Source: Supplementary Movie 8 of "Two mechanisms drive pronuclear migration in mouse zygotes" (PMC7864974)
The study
The authors inject mouse eggs with mRNAs for fluorescent markers, fertilise them in vitro, film the living zygotes, and test what the cytoskeleton does in the movement of the male and female pronuclei.

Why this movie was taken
It belongs to the experiments in which Spire2, an actin nucleation factor, is overexpressed. The zygote expresses EGFP-UtrCH, which reports F-actin, and mScarlet-Spire2, which is present but not shown. The single panel is a close-up near the cell surface and the forming male pronucleus; no DNA or pronuclear marker is shown. Colour is F-actin signal intensity, not separate markers: blue appears to be low, then green, red and grey highest. Airyscan super-resolution, single optical plane, about 30 s between frames; the printed clock (min:s) runs from 00:00 to 23:12, and zero is the start of acquisition, not pronuclear formation. Scale bar 10 µm.

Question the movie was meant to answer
With extra Spire2, where is F-actin around the male pronucleus and the nearby cell surface, and does its distribution change over time?

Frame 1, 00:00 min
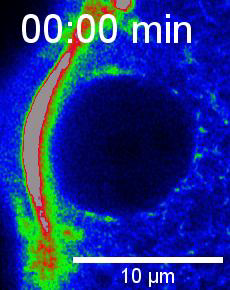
After fertilisation, the sperm chromatin decondenses and gains a nuclear envelope, becoming the male pronucleus. This happens beneath a fertilisation cone, an actin-rich bulge of the egg cortex induced by the sperm chromatin (PMC2746308), and the pronucleus must then leave the surface to meet the female pronucleus in the centre. Earlier work links cone flattening and cytoplasmic actin to the inward movement, along with microtubules and dynein. In mouse eggs, Spire proteins work with formin-2 to nucleate actin filaments (PMC3128265), often from Rab11a-positive vesicles, so extra Spire2 should exaggerate whatever this pathway builds near the pronucleus.

At the start, the male pronucleus is already round, about 9 µm across, and lies about a micrometre beneath a dense F-actin crescent that bows outward over it. Its interior has almost no UtrCH signal, so little F-actin is detectable there. The crescent is not the cell's outer surface: UtrCH-containing cytoplasm continues outside it and runs out of view, so the cone's outer surface lies farther out and the cone has not yet flattened. The crescent is at the top of the intensity scale, which could hide changes within it. On the cytoplasmic side, small F-actin foci dot the pronuclear edge and a fine meshwork fills the cytoplasm. The foci may be sites of Spire-driven nucleation, but Spire2 is not shown, a companion zygote without added Spire2 has similar perinuclear F-actin, and one frame cannot reveal whether they push, pull or simply accumulate there.

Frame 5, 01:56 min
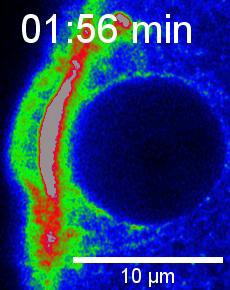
The cone's outer surface is settling back toward the F-actin crescent, so two F-actin layers now come into view. At first the cytoplasm outside the crescent extended beyond the field; as the surface retreats, an outer F-actin layer appears from the cone's base, closes into a continuous arch by 01:27, then strengthens and sits closer in by 01:56. This resembles the late life of a bleb, in which membrane has lifted off its old cortex, cytosol fills the gap, and new actin assembles beneath the membrane before it is pulled back. However, no membrane is marked, detachment itself was not seen, and part of the layer's appearance is simply its entry into the field; a focus shift across a sloping cone could also contribute.

The crescent flattens and moves inward by about 1.2 µm. The pronucleus moves inward by about 1.5 µm, so the gap between them widens slightly, from about 1.2 to 1.5 µm, and the frames cannot say which drives which. F-actin foci on its cytoplasmic side come and go, arguing against stable anchors, while F-actin persists at its flanks, closest to the cortex.

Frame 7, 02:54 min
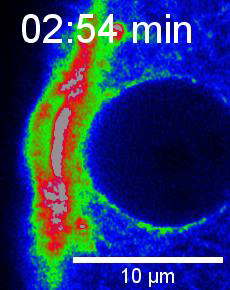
The cone is remodelling into a single, flatter cortex: the old inner F-actin crescent is shrinking while the layers around it gain F-actin. The crescent's densest part thins and shortens from about 9 to 4.5 µm. F-actin fills the low-signal space outside it, and dense patches appear at both shoulders, where the two layers meet. The outer edge retreats by about 1 µm. This fits the retraction phase of a bleb, in which a rebuilt cortex contracts as the old one is dismantled. Myosin is probably involved but is not shown, and a focus change could still contribute.

The pronucleus and the crescent's midline move inward together, by roughly 0.7–1 µm. The gap between them widens only from about 1.5 to 1.8 µm, largely because the crescent itself thins, while F-actin in the gap increases. The movement is therefore compatible with a push from the retracting cone passed on through this actin layer, with actin growth in the gap, or with a microtubule pull from the far side; these frames do not separate them. F-actin along the pronucleus's lower flank becomes a longer, more continuous arc, while foci on its far side remain brief.

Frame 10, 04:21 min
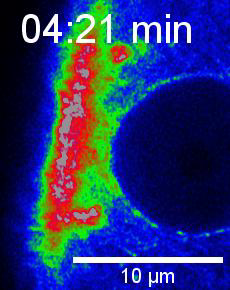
The cone finishes flattening, and its two F-actin layers merge into one broad cortical band. The old crescent breaks into pieces by 03:23 and is largely gone by 03:52. By 04:21 a ragged line of dense patches lies nearer the outer edge, now nearly straight, consistent with new cortex replacing old.

The cone's outer edge and the pronucleus each move inward about 1.7 µm, keeping roughly 4 µm of F-actin-rich cytoplasm between them. The retracting cone could therefore push through this layer, but the edge slows in the last 30 s while the pronucleus does not, so another force, such as a microtubule pull, may contribute.

F-actin foci inside both shoulders move about 2 µm closer together, and the lower one becomes a 3 µm bar joined to the cortex. They may be cuts through a fold or ring at the cone base, though one plane cannot show this. The lower-flank arc breaks into spots, so it was not a lasting structure.

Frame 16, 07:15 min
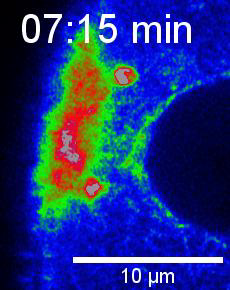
The cortical F-actin behind the pronucleus now draws together along the surface while the pronucleus moves inward without the cone. The band's lower end pulls in by about 3.4 µm, and its densest core, briefly consolidated at 04:50, shrinks from about 10 to 3 µm long. The two shoulder foci move about 3.4 µm closer together; the lower bar compacts into a spot, while the upper focus brightens and briefly looks hollow. This fits a ring at the cone base closing as the cone's actin disassembles, and in another zygote of this study that shows Spire2 itself, a ring at the cone base does close into a compact cortical patch behind the male pronucleus. One plane cannot prove a ring here, and actin-coated vesicles could also produce such spots.

The pronucleus travels about 2.2 µm, more slowly in the second half, while the outer cortical edge stops retreating and shifts outward by about 0.5 µm near its middle. Their separation grows from roughly 4 to 7 µm, so direct pushing by a retracting cone cannot explain this phase. The cytoplasm between them thins into a loose meshwork, but F-actin strands stay close behind the pronuclear edge as it advances. They could push locally or simply trail behind a pronucleus pulled by microtubules.

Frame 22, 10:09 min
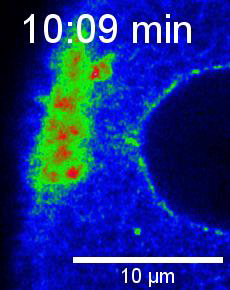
The pronucleus pauses while the cortical F-actin left by the cone dims and keeps contracting in length. Its near edge fluctuates by about 0.5 µm without net inward progress and stays roughly 7 µm from the outer cortical edge. F-actin spots and short arcs still line both pronuclear flanks, and a small spur remains facing the cortex, so F-actin there is not by itself enough to sustain movement. Any microtubule pull may also have weakened or become balanced, but microtubules are not shown.

The cortical band loses its densest core, leaving separate patches, shortens from about 12 to 10 µm and narrows from about 5 to 4 µm, while the meshwork behind the pronucleus thins, especially after 08:42. The pronuclear F-actin does not dim comparably, so bleaching alone is unlikely; local disassembly probably outpaces nucleation.

Both shoulder foci show hollow centres, then dim and draw toward the cortex by about a micrometre. They come about 1 µm closer until the lower one merges with the band's lower tip around 09:11, and that tip continues to pull in, 1.7 µm over the interval. Closure of a ring or cap therefore continues in this plane. The foci could be actin-coated vesicles or folds shed at its edge: a companion zygote without added Spire2 also releases hollow F-actin bodies from the edge of its dense cortical crescent.

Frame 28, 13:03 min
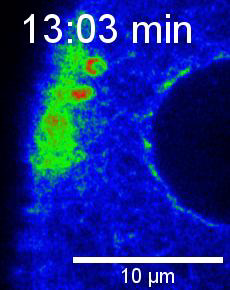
The pronucleus remains almost stalled while the remnant cortical actin keeps shortening and dimming. Its near edge wavers by up to about 0.2–0.3 µm between frames and ends only about 0.6 µm farther inward, a slow creep rather than renewed migration. The cortical band shortens from about 10 to 8.6 µm as its lower end draws in by about 1.2 µm, and it loses most of its dense patches by 11:36; the lower end stays broad but dim.

The actin around the pronucleus turns over rather than simply fading. The spur facing the cortex loosens into a wider cluster and disappears, a thin rim follows, and short bars line both flanks by 13:03. Brief strands from the cortical band toward the pronucleus also do not last, arguing against a stable tether holding it back.

The upper shoulder focus stays bright and rounds into a hollow ring about 1.3 µm across, its cytoplasmic spur withdrawing by 13:03. A second elongated, F-actin-rich body appears below it in the last 30 s. These look like actin-coated vesicles, perhaps internalised cortical membrane, but tubular folds entering the focal plane remain possible. Neither membrane nor Spire2 is shown.

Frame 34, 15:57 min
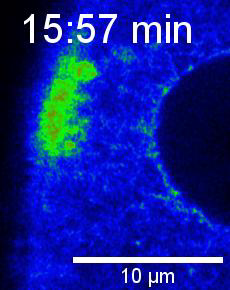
The cone's remnant cortical actin continues to compact as well as shrink. The F-actin band shortens from about 8.6 to 6.5 µm, its lower end drawing back by about 1.2 µm, yet its middle stays dense and forms a more continuous core. Pure disassembly should thin it throughout; contraction, or continued nucleation in the centre, probably accounts for what remains.

The elongated body shrinks and merges with the band by 14:01. The hollow ring dims early and ends about 0.7 µm closer to the cortex, touching it; a smaller body persists at the band's lower inner edge from 14:59. This weakens the idea of membrane being carried inward. In mouse oocytes, Rab11a vesicles on which Spire recruits formin-2 move outward with myosin Vb (PMC3934834), but folds flattening back also fit.

The pronucleus creeps inward by only about 0.4 µm, barely more than its frame-to-frame wavering. Its flank bars disappear and reform elsewhere within 30–60 s, so rapid actin turnover continues without fast movement.

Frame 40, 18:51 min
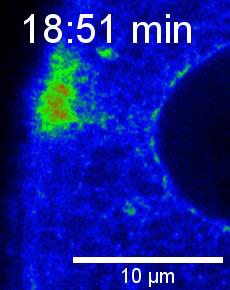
The cone's remnant cortical F-actin keeps condensing while the pronucleus stays parked. The band shortens from about 7 to 6 µm as its lower end draws back steadily by about 1.5 µm, and its core becomes denser. Concentration while the band shrinks strengthens the case for contraction, probably by myosin, or continued central nucleation, over disassembly alone.

In the cytoplasm, a hollow F-actin ring about 0.8 µm across appears at 17:53, and a compact, much brighter spot lies nearby by 18:22. Only a dim, loose patch remains in that area by 18:51. This may be a brief burst of actin assembly around a vesicle, which would fit Spire2 activity, but a shell drifting through focus could look similar. The shoulder ring persists until 18:22, then loses its outline within 30 s, while a separate body deeper inside brightens.

The pronucleus gains a nearly continuous F-actin rim at 16:26 that breaks up by 16:55. A loose trail of F-actin spots later spans the gap from the band, yet the pronuclear edge still only wavers.

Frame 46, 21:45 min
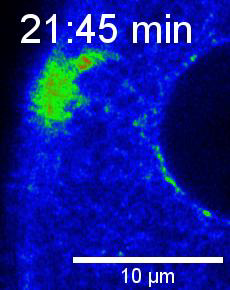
The cone's remnant cortical actin fluctuates in density while its overall size changes little. Its core peaks at about 19:20–19:49, then becomes more diffuse, returning to roughly the density it had at 15:57, while its lower end draws in by only about 0.4 µm. Disassembly or spreading probably outpaces contraction and nucleation in the core for these two minutes, but the drop is no larger than the earlier rise, so it need not mark the patch's final dispersal.

A shoulder body remodels quickly beside it. It loosens at 19:49, becomes hollow at 20:18, and brightens on a short F-actin stalk from the band at 21:16. By 21:45 it is a dense spot abutting the band, about 1.5 µm nearer the cortex, with a tail trailing into the cytoplasm. An actin-propelled vesicle moving outward would fit, as would a tubular membrane fold being drawn flat; neither membrane nor Spire2 is shown.

The pronucleus makes almost no inward progress. F-actin on its upper flank gives way to a lower-flank signal that dims at 20:47, then rebuilds into a 3.5 µm arc, showing local turnover without clear movement. The bright cytoplasmic patch is gone by 19:20.

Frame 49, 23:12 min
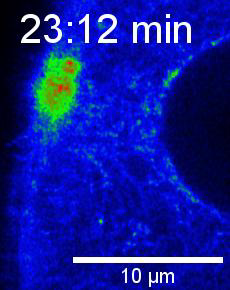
The cone's remnant cortical F-actin condenses again. Its dense core returns as patches by 22:14 and fills in by 23:12, while the whole patch, including the attached shoulder body, shortens from about 5.5 to 4.5 µm, consistent with renewed contraction or nucleation.

The shoulder body joins this band. Its tail separates into a spot about 2 µm away by 22:14 and is gone by 22:43, while the body rounds up, moves outward by about 1 µm and becomes embedded in the band's inner edge. Outward vesicle delivery fits, but so does a tubular fold that breaks and retracts, since membrane is unmarked.

The pronucleus makes no clear inward progress. Its lower-flank arc fragments, a bar forms farther along by 22:43, and an upper-flank bar and looser spots facing the cortex appear by 23:12. F-actin therefore keeps turning over around a stalled pronucleus. This movie has no control of its own, but a companion zygote without added Spire2 also shows spots and arcs around its pronucleus and hollow F-actin bodies near the cone edge, so neither feature can be credited to excess Spire2.

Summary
The male pronucleus leaves the cortex as the fertilisation cone flattens above it. At 00:00 it lies beneath a dense F-actin crescent, and the cone's cytoplasm extends past the crescent and out of view. By 01:27 the retreating cone surface brings a second F-actin layer into the field, and by 04:21 the two have merged into a flatter cortical band, resembling bleb retraction. Cone and pronucleus move inward together, at about 1 µm/min for the pronucleus, so the cone could push.

Between 04:21 and 07:15 the pronucleus travels about 2.2 µm farther while the cortex stays put, so cone retraction cannot explain this phase. Local actin or microtubule–dynein forces may, but neither was tested here.

After about 07:15 fast migration stops. The near edge drifts inward by only about 1.3 µm from 10:09 to 23:12, and the pronuclear centre also slides about 2 µm along the surface from 07:15. Meanwhile the cortical band shortens steadily, from about 17 µm at 04:21 to 10 µm at 10:09 and 4–5 µm at 23:12, mostly by its lower end drawing in. It dims until about 14:00 and then stays dense in the middle, suggesting contraction or central nucleation as well as disassembly. Pronuclear F-actin keeps turning over.

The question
The movie largely answers it for this zygote. F-actin is densest in the cone crescent (00:00), then fills the cytoplasm between cortex and pronucleus (04:21), and finally concentrates in a shrinking cortical patch behind the pronucleus (10:09, 18:51, 23:12). Around the pronucleus, F-actin forms discontinuous spots, bars and arcs throughout, with little detectable inside; loose foci also lie between pronucleus and cortex at 18:51 and 23:12. The far side leaves the field early, so the full perimeter cannot be followed. The study's companion zygote with UtrCH alone also shows a saturated cortical crescent that fades, perinuclear F-actin and hollow F-actin bodies, so these do not require extra Spire2. Different framing and timing prevent a quantitative comparison, so what excess Spire2 adds remains unanswered.

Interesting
1. The cortical F-actin may be a ring or cap that closes. The shoulder foci come about 4–5 µm closer together between 04:21 and 09:11, then the band's lower end keeps pulling in. In another zygote of the study, labelled Spire2 forms a ring at the cone base that shrinks to a compact patch behind the pronucleus within about 15 min. Confidence is moderate, since one plane cannot show a ring here. Volume imaging of F-actin, Spire2 and myosin, with myosin inhibition, would test it.

2. Hollow F-actin bodies near the cone shoulder shift outward, and one joins the band (10:09–23:12). In the companion zygote without added Spire2, similar bodies separate from the crescent's edge and move inward. They may be actin-coated vesicles or collapsing membrane folds, and confidence in their identity is low. Imaging Rab11a, Spire2 and membrane together in 3D, then blocking Rab11a or myosin V, could distinguish them.

3. The pronuclear outline enlarges, from about 9.4 µm across at 00:00 to 10.6 µm at 10:09 and roughly 11.5 µm at the end, the last estimated from visible curvature. Growth by nuclear import is plausible and would make near-edge tracking underestimate movement of the centre. Confidence is moderate, since a plane moving toward the equator would look similar. Volume imaging with a nuclear envelope marker, with and without import inhibition, would test it.

